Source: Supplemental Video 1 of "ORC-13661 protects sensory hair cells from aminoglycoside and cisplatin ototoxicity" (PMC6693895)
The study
Aminoglycoside antibiotics and cisplatin can damage the sensory hair cells of the inner ear. The authors test a candidate drug, ORC-13661, for effects on this damage in zebrafish larvae, mouse cochlear cultures and rats, and ask how it might act.

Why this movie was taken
It is the condition without ORC-13661, to be compared with a second movie in which the drug is added. A lateral line neuromast of a living brn3c:gfp zebrafish larva (5-7 days after fertilization) is filmed during exposure to 200 µM neomycin-Texas Red. Green is GFP carrying a GAP-43 membrane-targeting sequence, expressed in hair cells; red is the neomycin-Texas Red conjugate. Single two-colour panel, spinning disk microscope, room temperature. The paper gives one image every 30 s, for 50 min from addition of the conjugate in the matching figure; no clock is printed, so the exact time span of this file is unsure. Scale bar 1 µm.

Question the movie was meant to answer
Where does the red signal appear over time, if anywhere, and does the appearance of the hair cells change during the exposure?

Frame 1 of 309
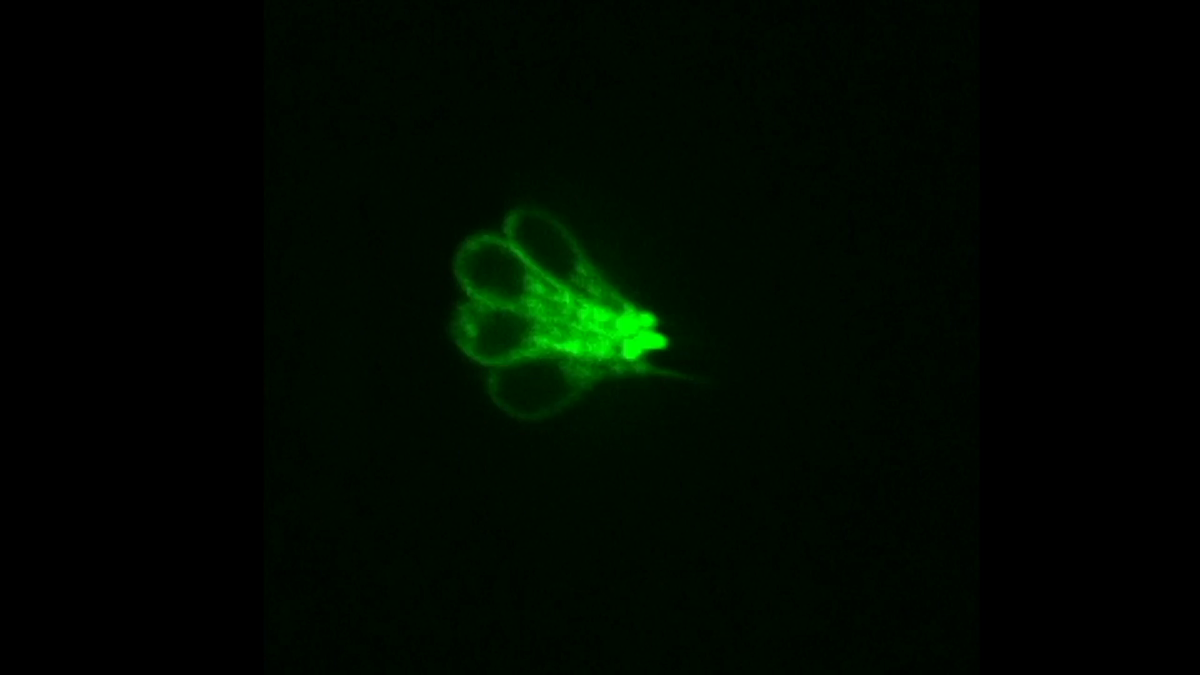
Lateral line hair cells sense water movement. Each is a pear-shaped cell whose narrow apex carries a bundle of stereocilia and a kinocilium projecting into the water, while its rounded base, known to contact afferent neurons, holds the nucleus. Bundle deflection opens mechanotransduction channels, and in other work these channels are also the main route by which aminoglycosides enter. Neomycin-Texas Red therefore asks whether, where and how fast the drug accumulates, and whether the cells then deteriorate.

At this point the neuromast looks intact. Membrane-targeted GFP outlines at least four hair cells in this plane, with smooth, continuous basolateral membranes and necks converging on a common apex. GFP is most concentrated there, as expected where tightly packed stereocilia stack a lot of membrane into a small volume, and a fine process tapering outward from the apex is probably a kinocilium. The mottled GFP in the necks probably marks Golgi and vesicle membranes above the nucleus, and the large GFP-poor ovals in the bases are probably mostly nuclei. Supporting cells surround hair cells in a neuromast but do not carry this label. No neomycin signal is seen, but the drug channel is blank even of background, so this frame is a firm baseline for cell shape and only a presumed one for uptake.

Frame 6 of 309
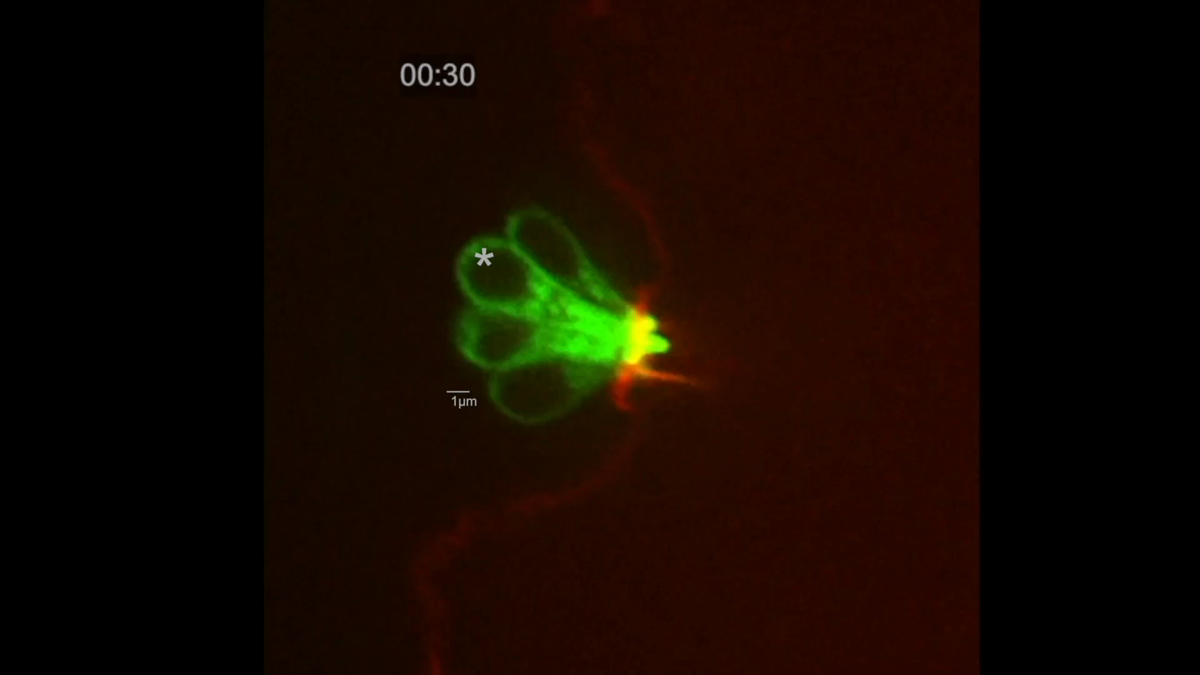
Neomycin has now reached the water around the neuromast and is meeting the hair cells at their apical ends, the part exposed to the outside. Within one imaging interval (clock 00:30), the conjugate raises a faint haze on the water side, traces the outer skin surface on both sides of the neuromast, and concentrates over the hair cell apices and along the probable kinocilium. Neomycin is polycationic, so much of this early signal is probably binding to negatively charged membrane and surface coat. The flanking skin, which has no hair bundles, also picks it up.

Overlap with GFP at the apex cannot yet separate drug stuck to the bundles from drug entering through transduction channels. The hair cell bases and necks show no clear neomycin signal, and the tissue beneath the skin stays darker than the water, consistent with an epithelial barrier. The cells keep their smooth outlines and shape, so contact has begun without visible damage.

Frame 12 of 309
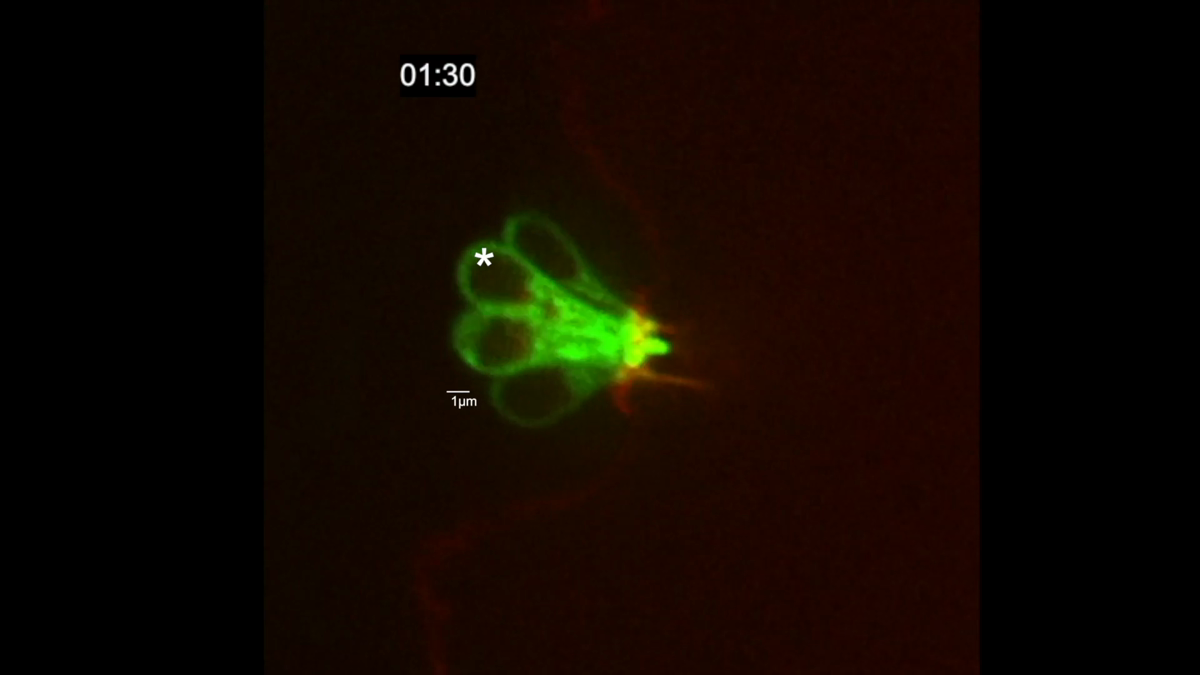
Neomycin now seems to be entering the hair cells. A faint signal has appeared inside the two central cells, the asterisked one and its neighbour, around the junction of neck and base and along the apical side of the probable nucleus. The water, skin surface and bundles all look dimmer than before, so a general brightening cannot explain it, although a small focus shift may contribute to the apical dimming.

The flanking skin, also coated with drug, shows no comparable internal signal. That selectivity fits entry through transduction channels, where the negative membrane potential would pull in a polycation, but endocytosis at the apex remains possible. The drug appears well below the bundles within about 90 seconds, so it has probably spread through the cytoplasm, though the signal is too weak to assign to cytosol, mitochondria or vesicles. The two outer cells show no clear uptake. All four keep smooth, continuous membranes, so early loading precedes visible damage.

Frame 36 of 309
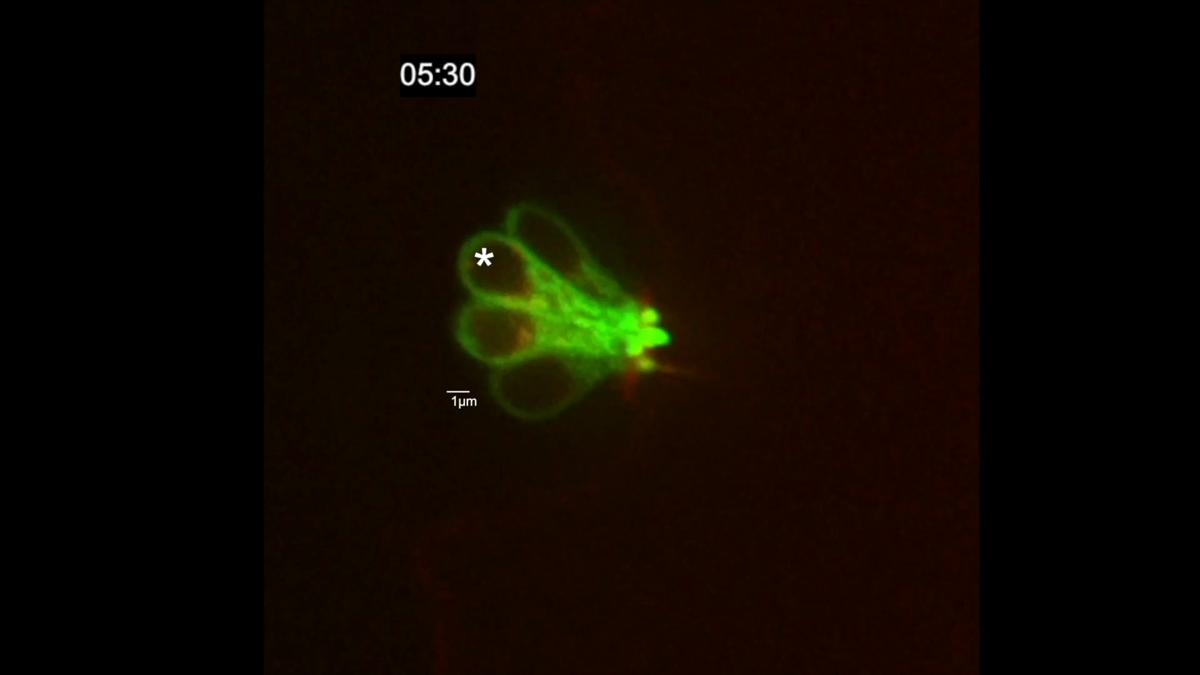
The two central hair cells keep accumulating neomycin, slowly and in one favoured place. The conjugate stays along the apical side of each probable nucleus and in small patches of the lower neck, and by 05:30 it forms a clearer patch in the asterisked cell's neighbour. Meanwhile the water dims a little and begins to level off. That looks more like added drug mixing through the bath than bleaching, because diffusion replaces free dye. The bundles and probable kinocilium fade more strongly, perhaps through a focus shift. Internal signal that holds or rises against this fading supports real retention, as expected if a polycation enters easily but leaves slowly.

The uneven distribution suggests binding or capture by organelles above the nucleus. Mitochondria, Golgi and endolysosomes all lie there. In other work on these cells, neomycin spreads diffusely through the hair cell and also collects partly in endolysosomal vesicles (PMC11602426), but these frames cannot choose between compartments. The outer cells remain weakly labelled at most. All four keep smooth membranes and their pear shape, so about five minutes of exposure has caused no visible collapse or blebbing.

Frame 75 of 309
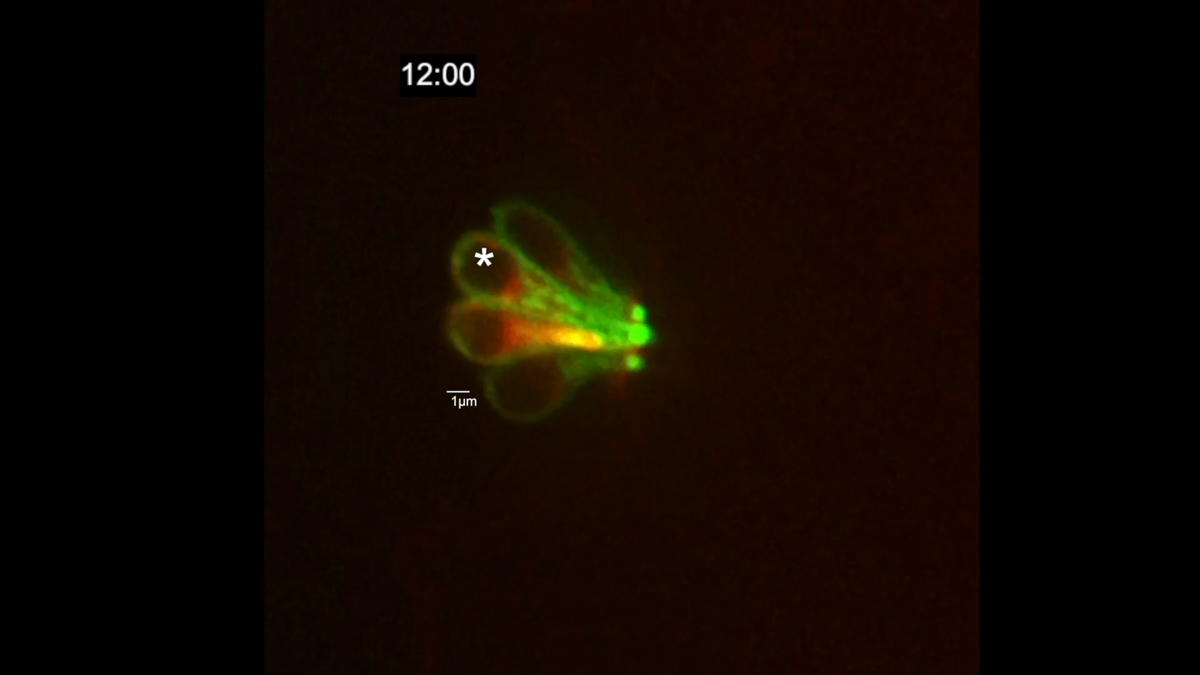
Neomycin uptake has changed from slow build-up to rapid loading in one hair cell. By 09:00 both central cells hold a clear cap of conjugate on the apical side of the probable nucleus. Between 10:00 and 11:00 the asterisked cell's neighbour gains a strong patch high in its neck, and by 12:00 this extends toward the base and joins the cap. The asterisked cell lags overall, but from about 08:30 it carries a compact, very drug-rich spot beside its nucleus that appears to slide basally along the nuclear edge by 11:30. A motile vesicle such as an endolysosome would fit. The outer cells stay faint.

The kinocilium's disappearance suggests a focus shift, but focus alone would not readily explain one neck brightening so strongly beside others. The apex-to-base order fits apical entry, though it does not distinguish transduction channels from endocytosis. The abrupt rise could mean faster entry or capture by neck organelles. Overlap with membrane-targeted GFP makes a membrane-rich compartment such as endolysosomes or Golgi plausible, but mitochondria remain possible.

The probable nuclei stay comparatively drug-poor. Cell outlines remain continuous without blebs, so even heavy loading has not yet visibly broken down the cell.

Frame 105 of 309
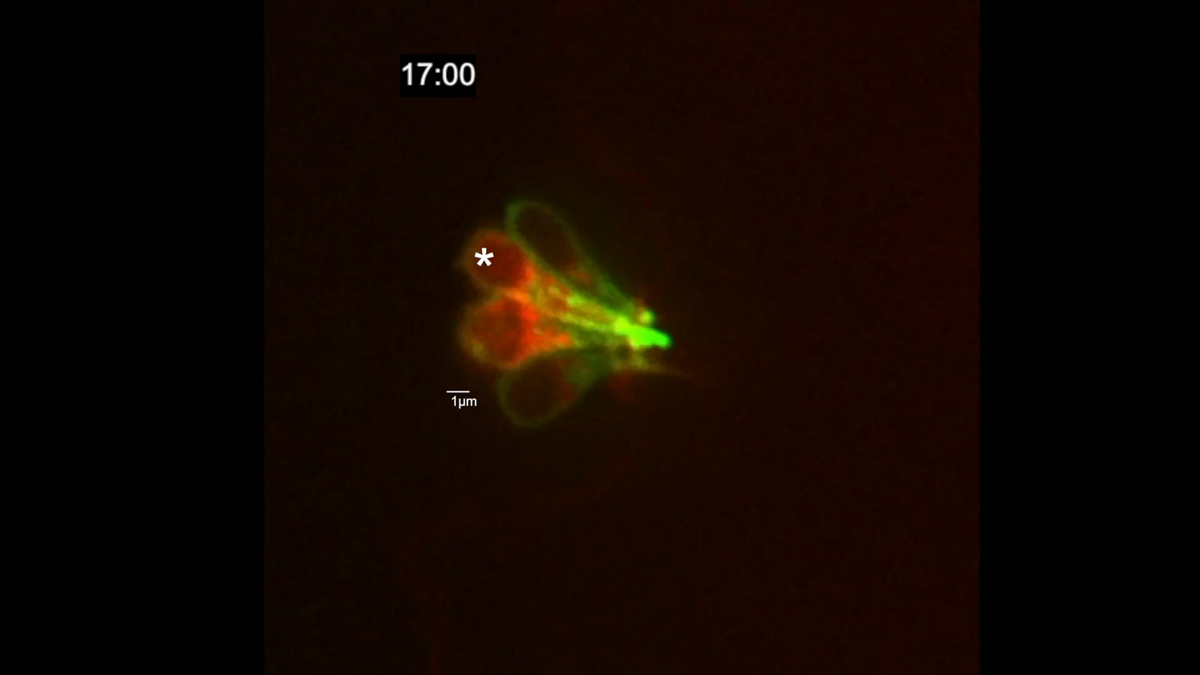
The most heavily loaded hair cell is now carrying neomycin into its base. From 13:00 to 15:30 the conjugate in the asterisked cell's neighbour stays densest in the neck while the cap broadens, and by 16:30 signal surrounds and partly overlies the probable nucleus as the neck patch narrows. This suggests drug spreading through the cytoplasm, or drug-filled organelles moving basally.

At 17:00 the asterisked cell's base, dim 30 s earlier, also appears filled with drug. A burst of entry or release from a compartment is possible, but the bundle and a probable kinocilium come into view and all the cells shift, so a new optical section probably contributes. Drug over the nuclear region may therefore lie above or below the nucleus.

The outer cells remain weakly labelled, so uptake stays uneven. The loaded cells' basal outlines look less crisp, and the asterisked base smaller, but the new plane prevents calling this shrinkage or membrane damage.

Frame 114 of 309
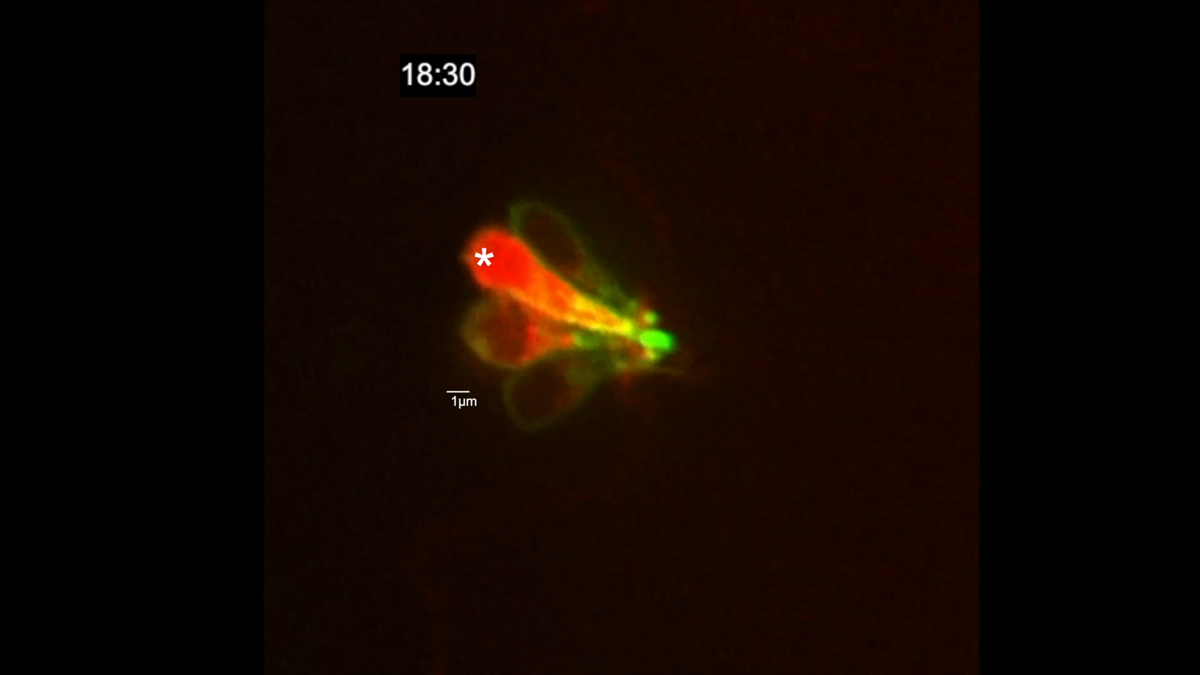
The asterisked hair cell is flooding with neomycin, overtaking the neighbour that loaded first. By 17:30 the conjugate brightens in its neck and in a rim around the probable nucleus. By 18:00 the nuclear region fills too, and at 18:30 neck and base glow almost uniformly. This rise continues while the outer cells stay faint and the neighbour dims slightly, so the filling I partly attributed to a new optical section at 17:00 was probably the start of a real event.

Spread from cytoplasm into the nuclear region suggests much of the drug is now freely diffusible, able to pass nuclear pores and perhaps bind nucleic acids. Drug release from organelles, faster channel entry or a leaking plasma membrane could each explain it. A leak alone would hardly exceed the dim bath unless drug binds inside.

The cell keeps its elongated form without blebs, though drug signal masks its basal membrane. The apical GFP is shorter and rounder, suggesting either bundle damage or a focus shift. Death is not yet evident.

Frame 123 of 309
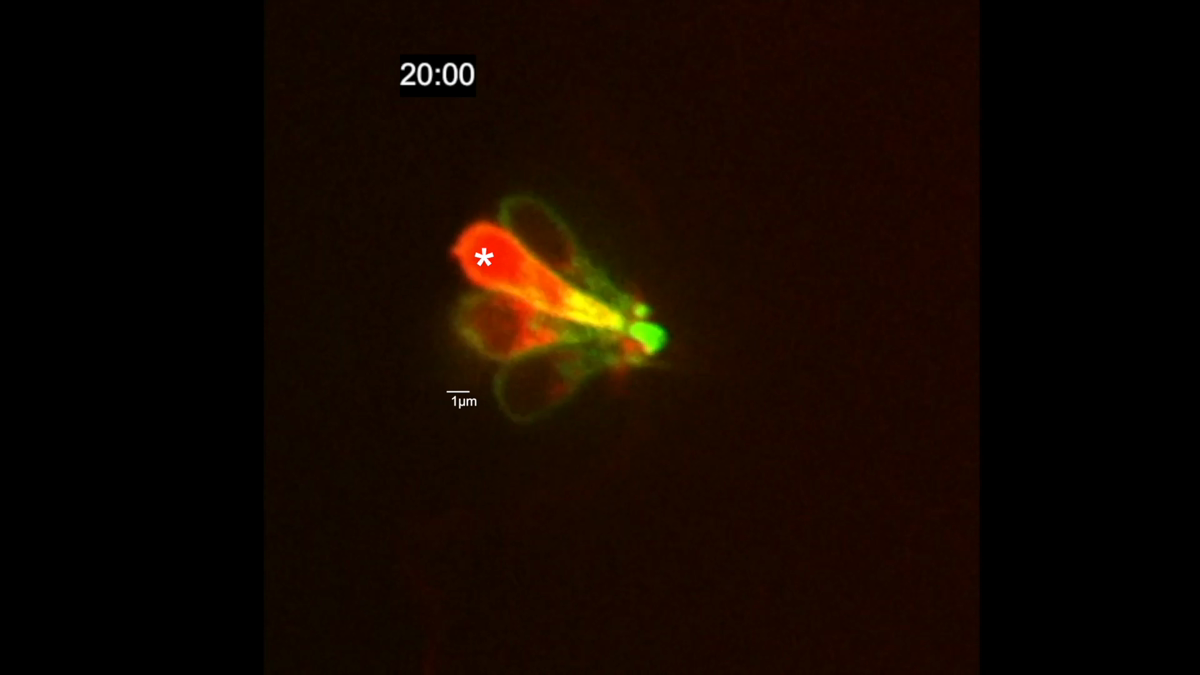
The asterisked hair cell has finished its rapid fill and now holds the neomycin, while its apical membrane is probably beginning to deform. From 18:30 to 20:00 the conjugate stays dense through base and nuclear region, though the display may be saturated there. Such retention argues against a wide-open plasma membrane, unless most of the drug is bound inside.

At the apex where this cell's neck ends, membrane-targeted GFP changes from a flat oval to a lobed, rounder knob, and GFP overlap in the neck strengthens. Aminoglycosides cause apical membrane blebbing in mouse cochlear cultures, so this could be an early bleb or a distorted bundle, although a small focus shift remains possible. A drug-filled point at the basal end is sharper, perhaps a small membrane protrusion.

The neighbour keeps its conjugate cap and a comparatively drug-poor nuclear region. The lower outer cell now shows a small patch on the apical side of its nucleus, the result of a slow, steady rise rather than a sudden start, so it seems to share the early phase of uptake at a lower rate. No cell has collapsed.

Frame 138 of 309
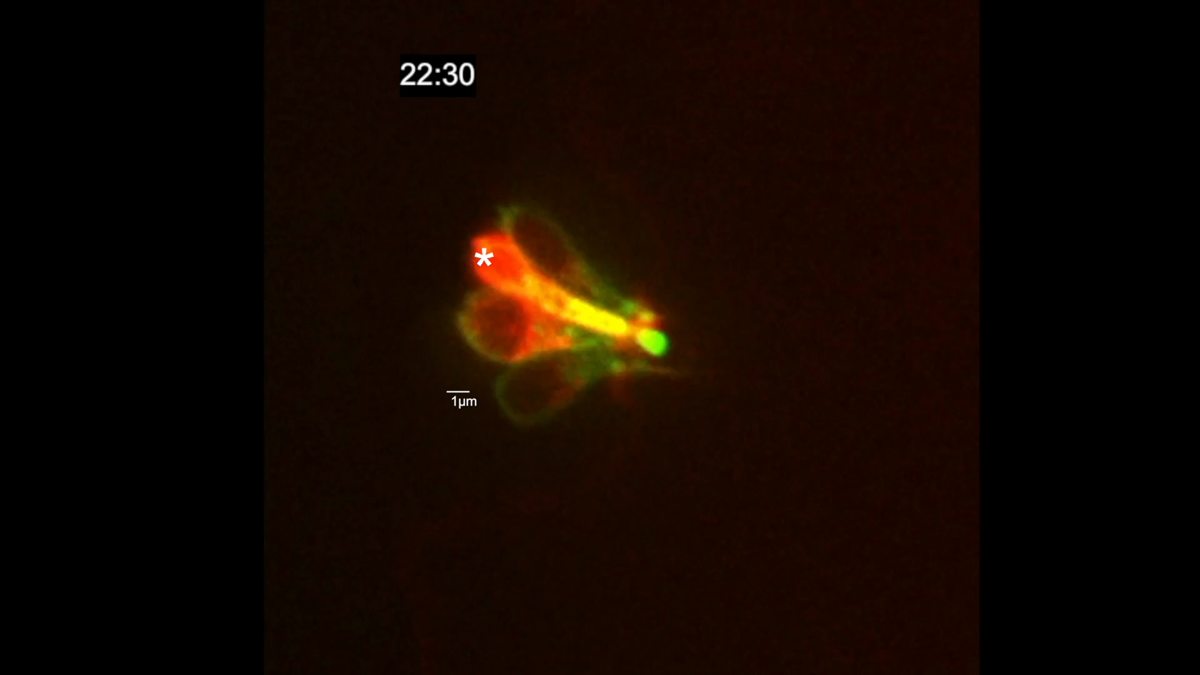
The asterisked hair cell is probably beginning to shrink after its heavy neomycin load. Its base stays nearly unchanged until 21:30. By 22:30 it has narrowed by about a fifth and its basal end has retracted more than half a micrometre toward the neck. The plane shifts back and forth at 22:00, but the base stays shortened when the earlier apical view returns, so focus alone is unlikely to explain it. Loss of water with ions, or cytoskeletal contraction, could reduce the volume; both fit early degeneration, but these frames cannot identify a death pathway.

The neck narrows too, and membrane-GFP condenses along its apical half into a solid, bright rod. The outer cells' membranes do not brighten in this way. Neck and organelle membranes packed into less volume would produce this.

The cell still holds dense conjugate, so it has not emptied through a wide-open membrane. Its apical GFP knob rounds and shortens instead of enlarging, which weakens my earlier bleb suggestion and leaves bundle distortion or focus. The neighbour keeps its rounded base and drug-rich cap. Slightly more signal over its nuclear region at 22:30 may come from the plane shift. The outer cells remain faint, so decline so far follows the heaviest load.

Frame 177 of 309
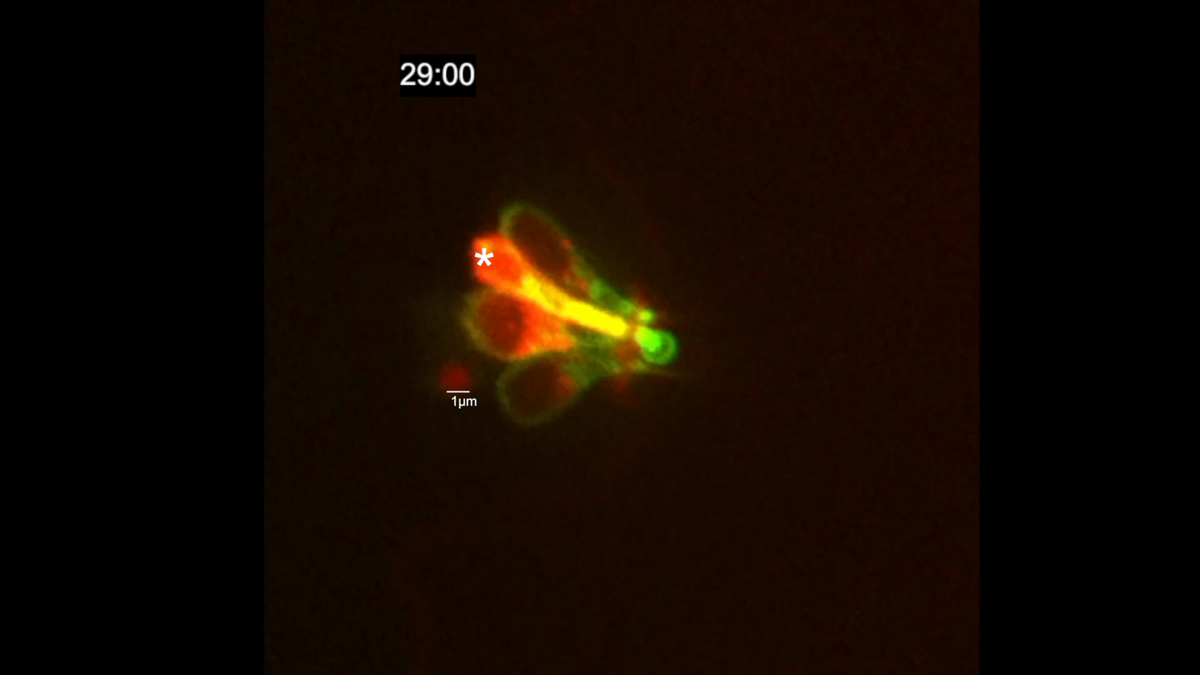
The asterisked hair cell is probably blebbing at its apex while its shrunken body stays nearly stable. From 27:00 to 28:00 a thin, membrane-GFP-lined shell grows beside the apical knob and persists at 29:00, so I was too quick to weaken the bleb suggestion. Such blebs can form where membrane detaches from the actin cortex and internal pressure pushes it out. The shell's interior looks drug-poor despite the loaded neck, so most drug is probably bound or the bleb poorly connected to the cytoplasm. Dense retention still argues against gross rupture.

A round, neomycin-rich body without clear GFP appears faintly near the neighbour's basal side at 27:00 and is distinct by 28:00. At about a third of the width of the neighbour's base it is too small to be a whole cell. It could be a shed fragment, drug-rich cargo inside an unlabelled phagocyte, or something entering focus; its source was not seen. In other work macrophages enter neuromasts within 10-20 min of neomycin and take up hair cell debris (PMC7820375).

The neighbour keeps its shape but gains a spot within its probable nucleus, perhaps drug bound to the RNA-rich nucleolus. The lower outer cell's supranuclear patch is clearer, consistent with continued slow loading.

